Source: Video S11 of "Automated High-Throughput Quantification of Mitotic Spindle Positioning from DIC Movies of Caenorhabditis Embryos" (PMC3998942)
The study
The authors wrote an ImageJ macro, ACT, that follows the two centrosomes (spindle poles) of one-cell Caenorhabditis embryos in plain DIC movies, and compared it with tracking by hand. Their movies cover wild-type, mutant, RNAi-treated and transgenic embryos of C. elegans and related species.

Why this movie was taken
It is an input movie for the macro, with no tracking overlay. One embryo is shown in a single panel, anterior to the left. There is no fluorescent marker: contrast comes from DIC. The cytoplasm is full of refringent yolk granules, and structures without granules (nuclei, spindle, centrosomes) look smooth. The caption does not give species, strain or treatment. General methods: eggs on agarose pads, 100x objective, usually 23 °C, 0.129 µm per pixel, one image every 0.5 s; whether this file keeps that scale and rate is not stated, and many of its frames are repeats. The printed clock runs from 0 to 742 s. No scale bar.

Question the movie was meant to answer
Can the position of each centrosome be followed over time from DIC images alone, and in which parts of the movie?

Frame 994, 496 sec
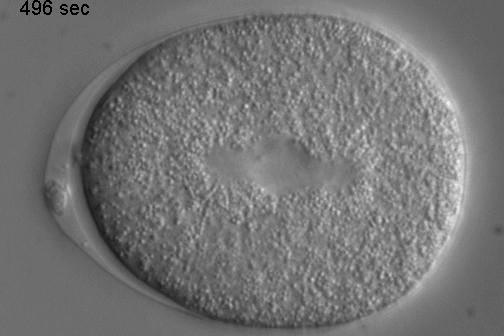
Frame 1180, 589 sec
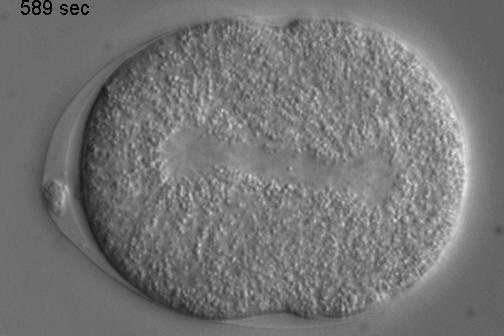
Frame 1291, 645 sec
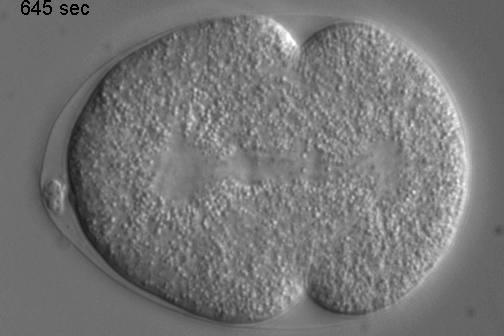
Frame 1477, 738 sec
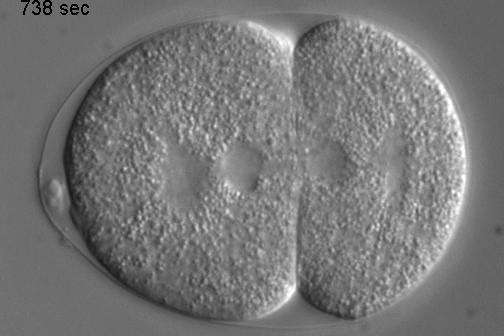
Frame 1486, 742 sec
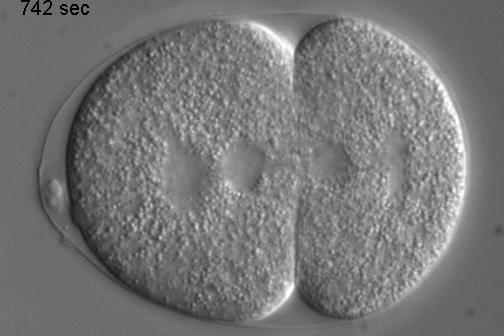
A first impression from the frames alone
Furrow cuts in closer to the posterior chromosome set, and the offset is then partly corrected. Seen: at about 636-645 s the clefts lie at roughly 58% of cell length, clearly posterior to the midpoint between the two transverse bands. By eye, the posterior band is only about a third as far from the cleft plane as the anterior band. Between about 678 and 738 s the partition settles back anteriorly to about 57%, while the posterior nucleus moves a few percent of cell length posteriorly. At 742 s the partition is much closer to midway between the nuclei. Known: in C. elegans both asters and midzone position the furrow, and cortical flow can move it. Inference: an early furrow set by asters or flow may be corrected by a midzone signal, by nuclear movement away from it, or by pressure between the daughters. The notes describe the furrow shift but not its mismatch with the chromosome sets or the later correction.

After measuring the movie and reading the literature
Furrow drifts toward posterior chromosomes, then partly recentres
In one worm embryo (1 of 4 measured) the dividing furrow slid until it lay almost against the rear set of chromosomes and later ended nearer the middle, about half of that because the rear nucleus moved and swelled backwards, which it also does in embryos without so large a mismatch.

Untested first: this is one unlabelled embryo of unknown strain. No midzone or myosin marker, flow measurement or z-stack is available, so no cause or corrective signal is shown, and no tool calls remained to add tests.

The mismatch itself is real. At 636 s the posterior chromosome set lies about 14 px from the furrow plane and the anterior set about 53 px. It peaks at ~669 s, later than the first reader thought: 10 against 63 px, an offset of ~26 px or about 3.4 um at the usual scale. Two measures of the bands agree at the peak. Drift and repeated frames are excluded, and averaging the oppositely tilted clefts does not remove it. The earlier start is less certain: at ~604 s the furrow was 2-4 px from the band midpoint by eye but 9-13 px by the automatic picks.

By 742 s the offset is ~4.5 px by nuclear centres and ~9.5 px by facing nuclear edges. About 10 px of the change is the partition moving anteriorly; about 12 px is the nuclear midpoint moving posteriorly. Against this, intensity edges leave 12 px at the end, and the late nuclear position is noisy. The correction is partial.

Comparison movies narrow the claim. The large offset occurs in 0 of 3 (N2, C. species 10, C. briggsae). C. briggsae has a smaller one of the same sign, ~8-10 px, that vanishes while its furrow stays still, because the posterior nucleus moves about 20 px posteriorly. The N2 nucleus also moves. Nuclear displacement is thus ordinary and need not be a response to a misplaced furrow. The N2 and C. species 10 furrows were read by eye, since automatic picks scattered.

As inference, the anterior edge advances ~11 px while the furrow shifts, consistent with unequal contraction pushing cytoplasm forward. Aster then midzone signalling fits less well, because at its peak the furrow is posterior to the pole midpoint too. An RNAi or mutant effect remains possible.

The source paper tracks centrosomes and shows no furrow measurement in the passages, Figures 1 and 4, Table S1 and Video S12 that I opened. The nearest paper opened is PMC4544045: in fly neuroblasts the furrow is off-centre from the central spindle and is later centred. PMC9799973 covers separate furrow cues in the worm zygote. What is left is a description of posterior overshoot and part return in 1 of 4 embryos; a relevant worm paper on PAR-4 and anillin was not opened.

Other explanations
1. Aster signal then midzone signal (the reader's idea; Bringmann & Hyman 2005, seen only as a citation in PMC9799973). For: early furrow near the pole midpoint; partition returns ~10 px. Against: at peak the furrow is 20+ px posterior to the pole midpoint as well. No midzone marker, so not tested. ~20%.
2. Abnormal genotype or treatment (Table S1 includes gpb-1, let-99 and short-embryo RNAi). For: large offset in 0 of 3 comparison embryos; tilting partition. Against: nothing identifies the strain. ~30% as a contributor, overlapping the others.
3. Projection or focus artefact from a tilted spindle or cleavage plane. For: one DIC plane, opposite cleft tilts. Against: both bands sharp together at 636-678 s; averaging the clefts leaves 20-26 px. Not excluded without z-stacks. ~10%.
4. Pressure between daughters returns the partition. Untested, ~15%, overlapping.
5. Frame, clock or stage artefact: excluded by checks. <2%.

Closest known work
Nearest: PMC4544045 (passages opened), Drosophila neuroblasts. The furrow shifts basally while the central spindle is still symmetric, so the midzone is off-centre; by telophase the central spindle has shifted and the furrow is centred. Same: furrow displaced toward the smaller daughter relative to the spindle middle, later recentred. Differs: fly cell with labels, where the spindle moves; here a worm zygote without labels, where furrow and posterior nucleus both move. Left as new: only the description, in 1 Caenorhabditis embryo, of a posterior overshoot and part return.
PMC5680339 (passages opened): myosin flows and spindle geometry set furrow position in fly neuroblasts. It cites 'PAR-4 and anillin regulate myosin to coordinate spindle and furrow position during asymmetric division'; from memory this is the C. elegans zygote with anterior displacement. Not opened, so worm literature on this exact point is incompletely checked.
PMC10238489 (passages opened): furrow position fine-tuned during ingression by polar contractility, fly.
PMC9799973 (passages opened): C. elegans zygote, separate centralspindlin and aster cues, asymmetric ECT-2; no posterior overshoot in the passages read.

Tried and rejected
Stage drift and repeated frames: none. Cell-edge finding by granularity locked onto the eggshell; replaced by intensity edges, with an unstable right edge. Bright-to-dark band edges were set aside late in the movie because they sit on nuclear borders, although they show less recentring. In N2 and C. species 10 the DIC shear runs vertically; some automatic furrow picks there (up to ~318-319) would imply a posterior offset, but they scatter and conflict with the partition seen at ~292-297 in enlarged images, so those two controls rest on reading by eye. Daughter areas and cortical flow were not measured. No tool calls remained for further tests at revision.

